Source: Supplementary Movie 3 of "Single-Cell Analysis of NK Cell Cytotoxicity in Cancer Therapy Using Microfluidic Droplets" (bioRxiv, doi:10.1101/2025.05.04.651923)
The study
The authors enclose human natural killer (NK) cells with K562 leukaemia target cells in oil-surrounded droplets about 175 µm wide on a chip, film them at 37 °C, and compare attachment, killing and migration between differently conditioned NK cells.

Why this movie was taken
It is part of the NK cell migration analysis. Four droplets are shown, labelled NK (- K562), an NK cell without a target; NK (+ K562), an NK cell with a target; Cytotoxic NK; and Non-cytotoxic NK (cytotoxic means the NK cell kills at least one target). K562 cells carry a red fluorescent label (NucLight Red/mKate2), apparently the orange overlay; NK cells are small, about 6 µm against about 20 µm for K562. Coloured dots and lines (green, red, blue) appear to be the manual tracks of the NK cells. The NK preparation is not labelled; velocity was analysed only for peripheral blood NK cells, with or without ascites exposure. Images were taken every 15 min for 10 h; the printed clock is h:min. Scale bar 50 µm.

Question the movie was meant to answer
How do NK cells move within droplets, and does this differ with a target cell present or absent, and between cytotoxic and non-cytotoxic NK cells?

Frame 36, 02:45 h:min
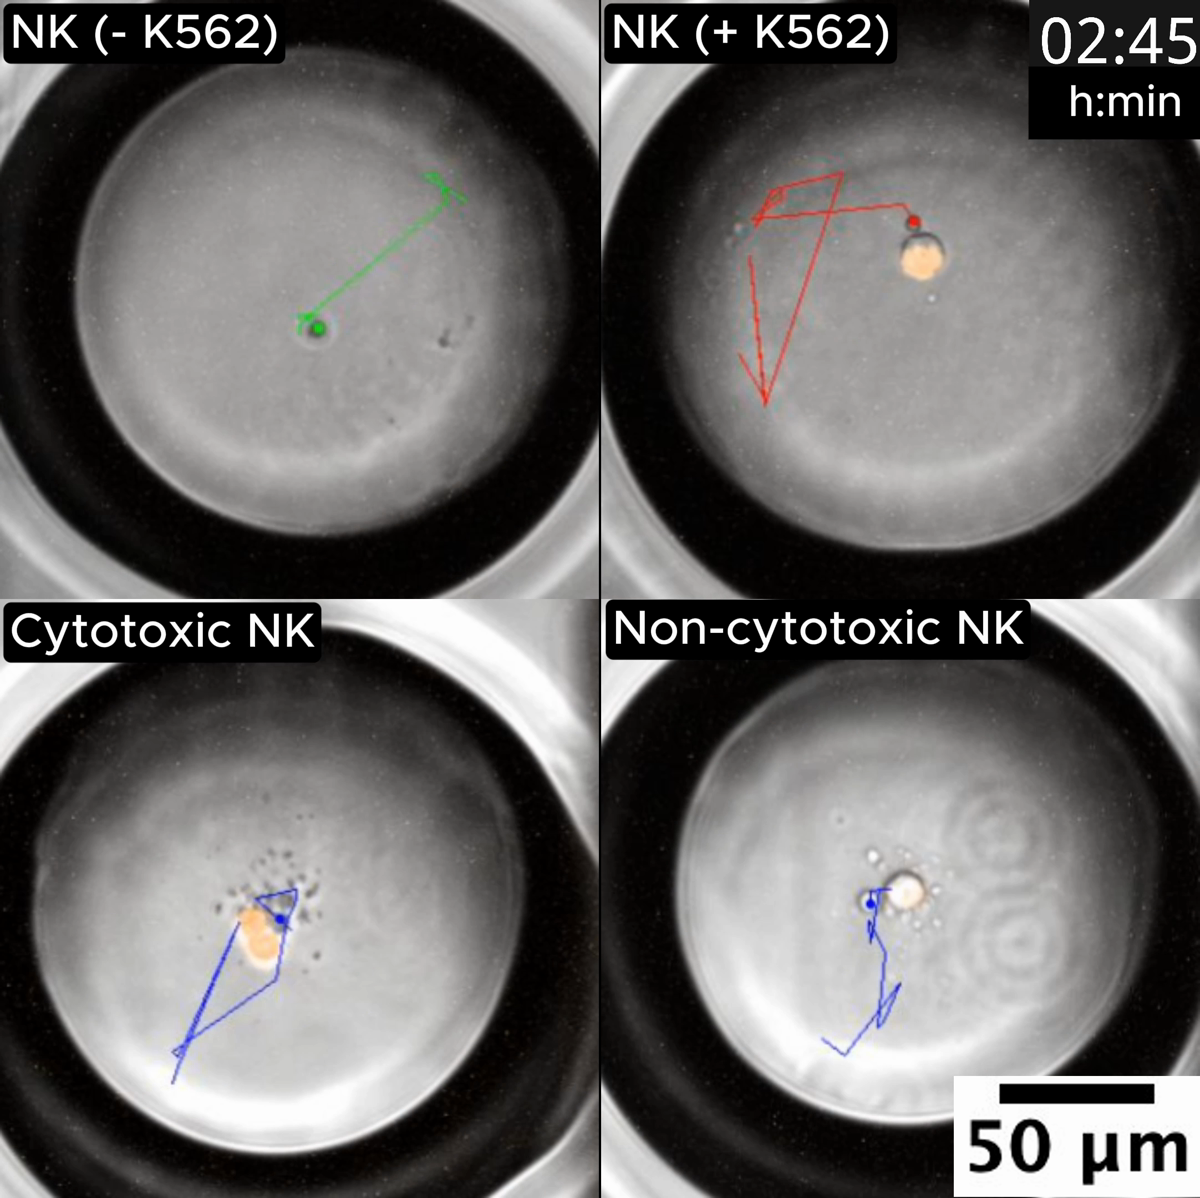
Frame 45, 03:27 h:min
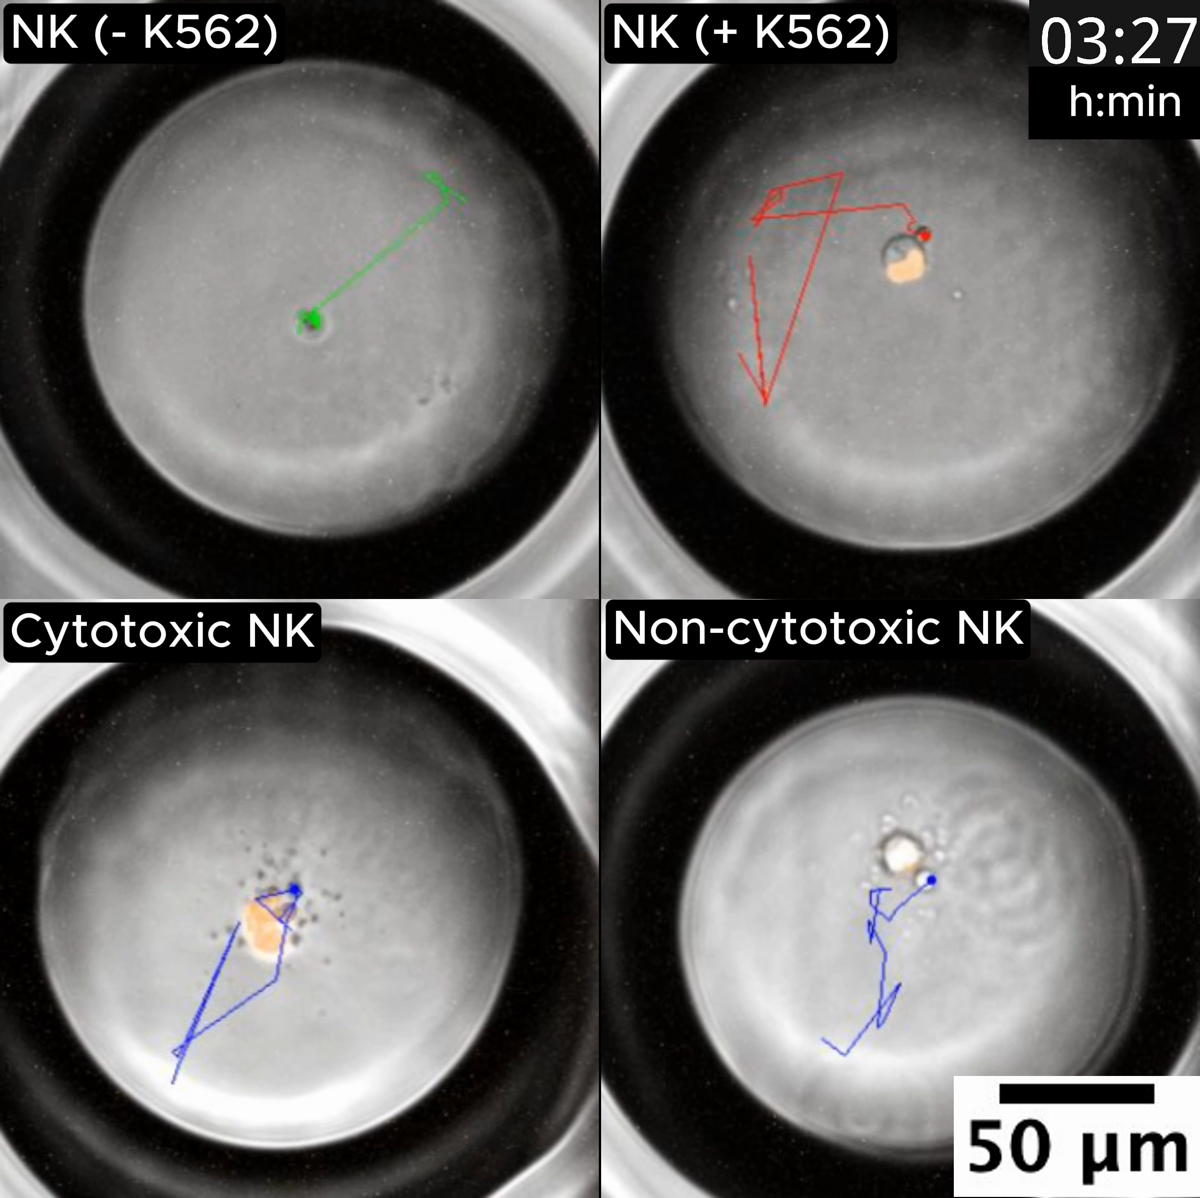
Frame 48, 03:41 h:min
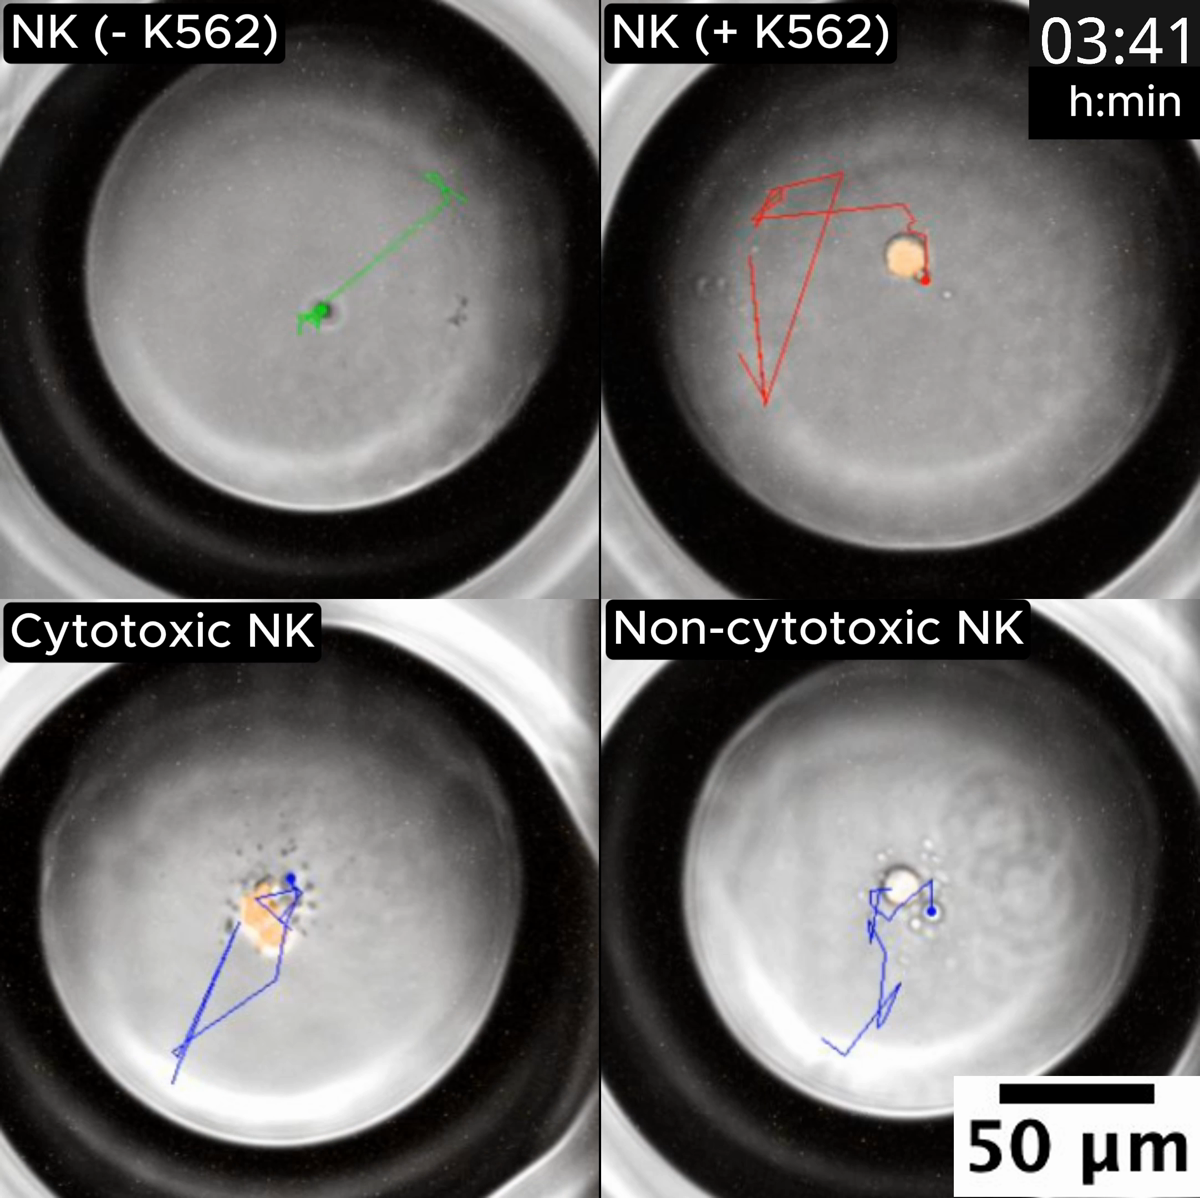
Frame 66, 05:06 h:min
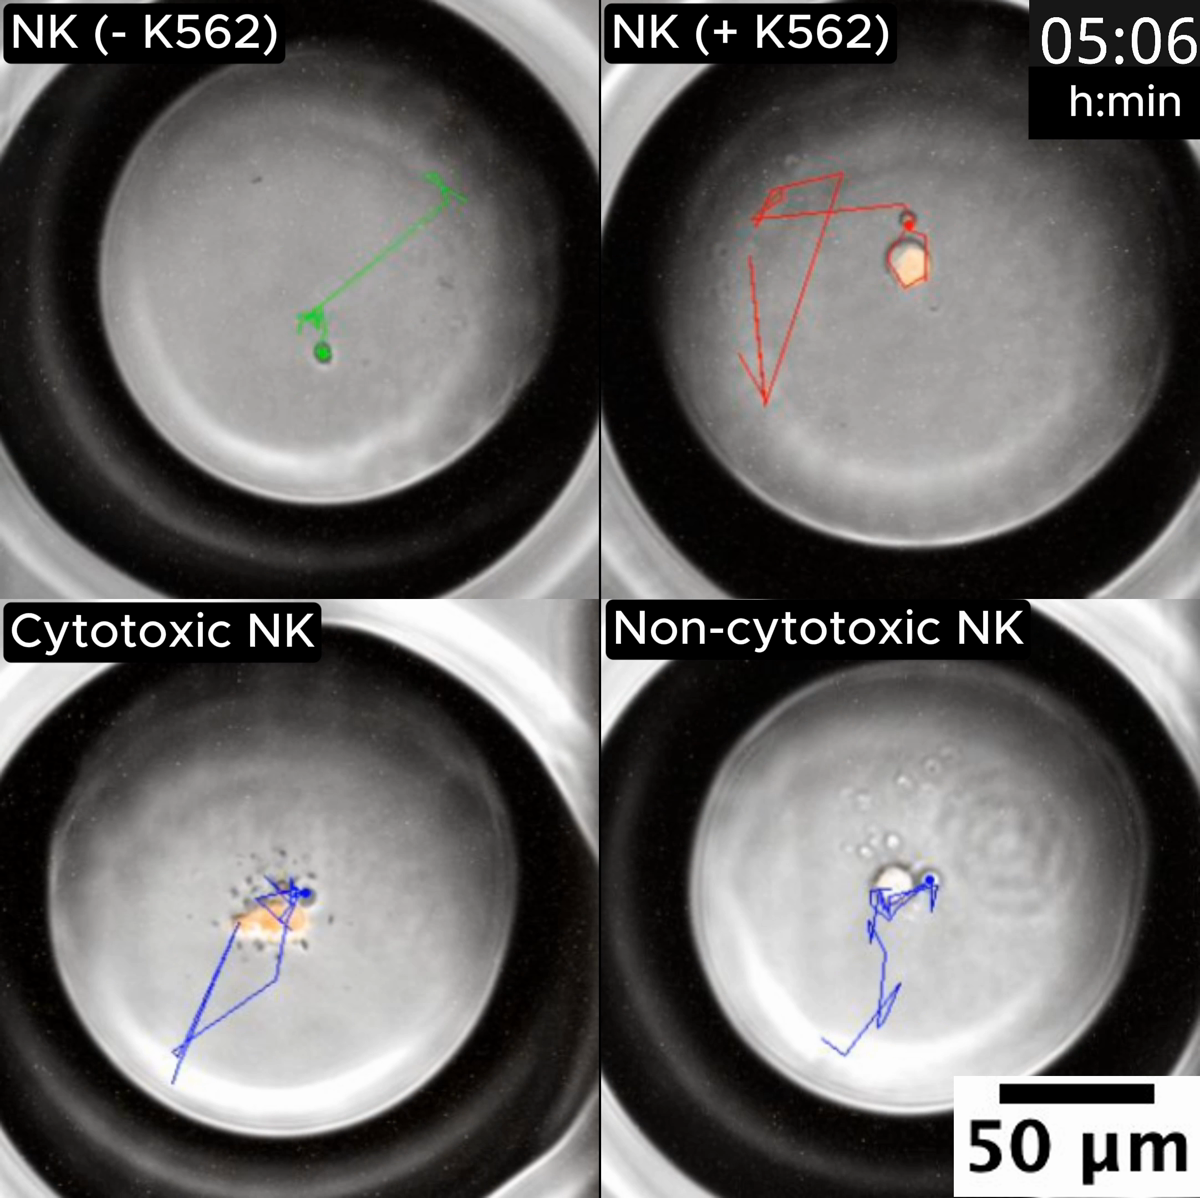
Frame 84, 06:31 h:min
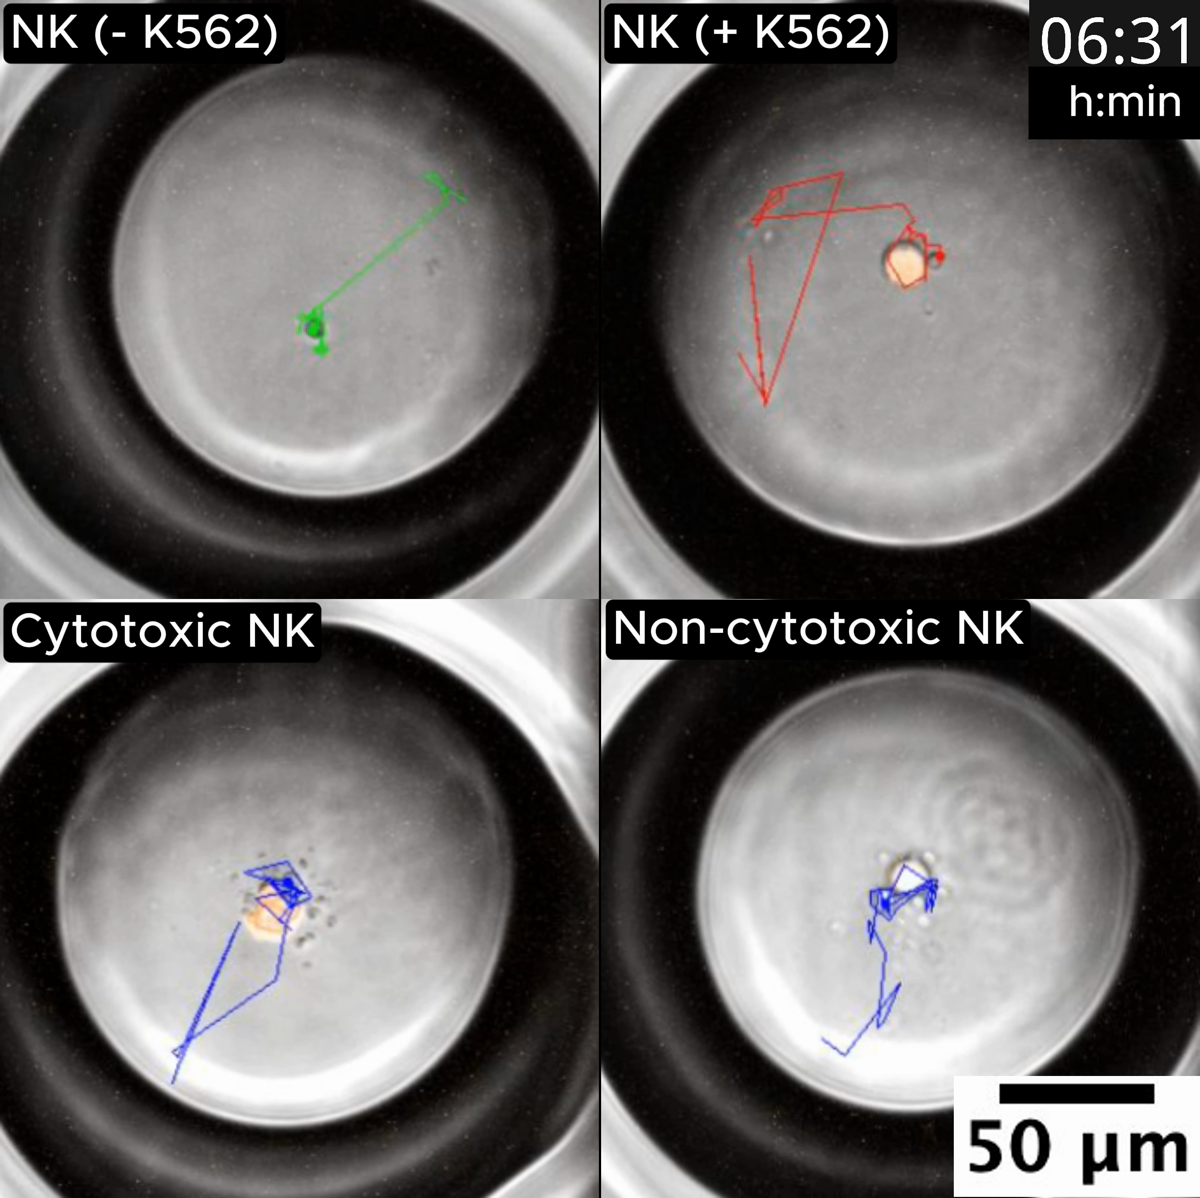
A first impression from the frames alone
NK cell orbits its target in one direction for more than a full turn, then parks. Seen: read in order, the NK cell lies at the target's top (02:45-03:13), upper right (03:27), lower right (03:41-04:00), bottom (04:19), left (04:33-04:52), top (05:06), upper right (05:58) and right (06:27-06:31). Every clear change of position is clockwise in the image, and together they make a little over one turn in under four hours. The target barely moves meanwhile. Afterwards the track piles up on that one side until the end, so the behaviour changes from circling to staying. The notes describe the pieces but not the single direction. Known: NK cells can scan a target's surface while in contact. Inference: random probing should reverse often, so one direction suggests persistent polarity of the crawling cell, a pair turning together, or steady fluid rotation. Parking could mark arrest at a preferred site or loss of motility. The target stays round, so a complete scan need not end in an evident kill.

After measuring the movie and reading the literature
NK cell laps its target, then wavers
In one droplet, one natural killer cell moved around the edge of a leukaemia cell for about one and a quarter turns in one direction over 3.8 hours, then wandered back and forth on one side without stopping; laps of this kind around a target were already described in 2014.

Natural killer cells can stay close to a target and still keep moving. The first reader saw one NK cell circle a K562 cell in one direction and then park. The circling is real as a sequence of positions in one cell; the parking is not.

Parking fails directly. The NK cell moves at 0.35 um/min during the lap and 0.32 afterwards; relative to its target it speeds up slightly. What changes is direction: after frame 85 it reverses repeatedly within an arc of about 80 degrees.

The movie holds one new image about every 14 min. I picked the NK cell body and fitted the target outline in each. From frame 37 to 85 all 16 steps are clockwise, for a net 451 degrees in about 3.8 h; with picking error 13-16 steps stay clockwise. The target's centre ranges over 6 by 3 um.

Several measurements weaken the claim of persistent polarity. A run of eleven large clockwise steps has a chance probability of 0.007 to 0.04, before allowing for its having been chosen by eye. The net turn is not diagnostic, and the non-cytotoxic NK cell has a larger apparent one through ambiguous jumps. Steps of 107 and 72 degrees could hide another route, and the NK cell stands about 4 um clear of the target at frame 67. A full one-way lap appears in 1 of 3 NK cells with a target: the non-cytotoxic one makes a partial run in the opposite sense, and the cytotoxic one shows no clear lap by eye. The other two movies offer no isolated pair, and tracking of the target-free NK cell failed.

Fluid rotation is unlikely: a speck stays below the target while the NK cell goes round. Turning of the pair cannot be excluded, because the target's uneven label is a weak marker.

The paper reports that attached NK cells move less. Its Figure 5b appears to plot this track, loop included, but with the target elsewhere. Figures 1-4 do not show it; the image of Supplementary Figure 11 could not be opened.

The behaviour is known. A 2014 microwell study named it motile scanning and shows an NK cell moving several laps around its target. What might remain, one sustained sense followed by confinement, rests on one cell with its mechanism untested. This is a modest further example in a droplet.

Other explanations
1. Undirected probing, or detaching and touching again, that looks ordered at 14-min sampling. About 23%. For: P = 0.007-0.04 before allowing for selection; ambiguous steps; gap at frame 67; reversals later and in the neighbouring droplet. Against: seven consecutive clockwise steps of 21 degrees or less after frame 67.
2. The pair turning together or target rotation carrying the NK cell. About 9%. For: the label-free part of the target changes place between frames. Against: the offset of the orange area does not follow the NK angle, but it is small (0-8 px) and too weak to exclude this.
3. Fluid circulation, droplet or stage rotation. About 3%. Against: the speck does not circulate; the adjacent droplet's run is in the opposite sense. The speck is one, picked by eye, and may not always be the same particle.
4. Artefact of the overlaid manual track. Rejected: the NK cell itself is visible.

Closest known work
PMC3945532 (opened): resting and IL-2-activated human NK cells in microwells; Fig. 5A caption: the NK cell 'moves several laps around the target cell before detaching'; motile scanning criteria met by 25% of activated and 8% of resting conjugates. Same: human blood NK cell, laps around one target, hours of imaging. Differs: HEK293T targets in microwells, about 1.6-1.7 um/min in attachment; here K562 in a droplet, about 0.35 um/min at coarse sampling. Left as new: at most one sustained sense followed by confinement to one sector, in one cell; I did not find rotational sense discussed in the parts read.
PMC2707003 (passages opened; abstract): LFA-1 ligation gives asymmetric spreading and migration, NKG2D a stop signal; possible mechanism, not orbiting.
PMC8385055 (passages opened): NK-K562 pairs in droplets; no orbiting in those passages.
PMC2980494 and PMC1828617 (passages opened): nothing on laps in those passages.

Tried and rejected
Threshold segmentation of the target failed; outline fitting replaced it, and its radius often sits at the 25 px limit. The authors' dot as NK position: often beside the cell. Orange-area offset as a rotation marker: too weak. Net turn as a test: not diagnostic. Target-free NK cell as control: first run returned nothing, second locked on to other structures, so its output is not used. Movies 1 and 2: no isolated pair. Non-cytotoxic positions were read by eye from contact sheets and are rough.

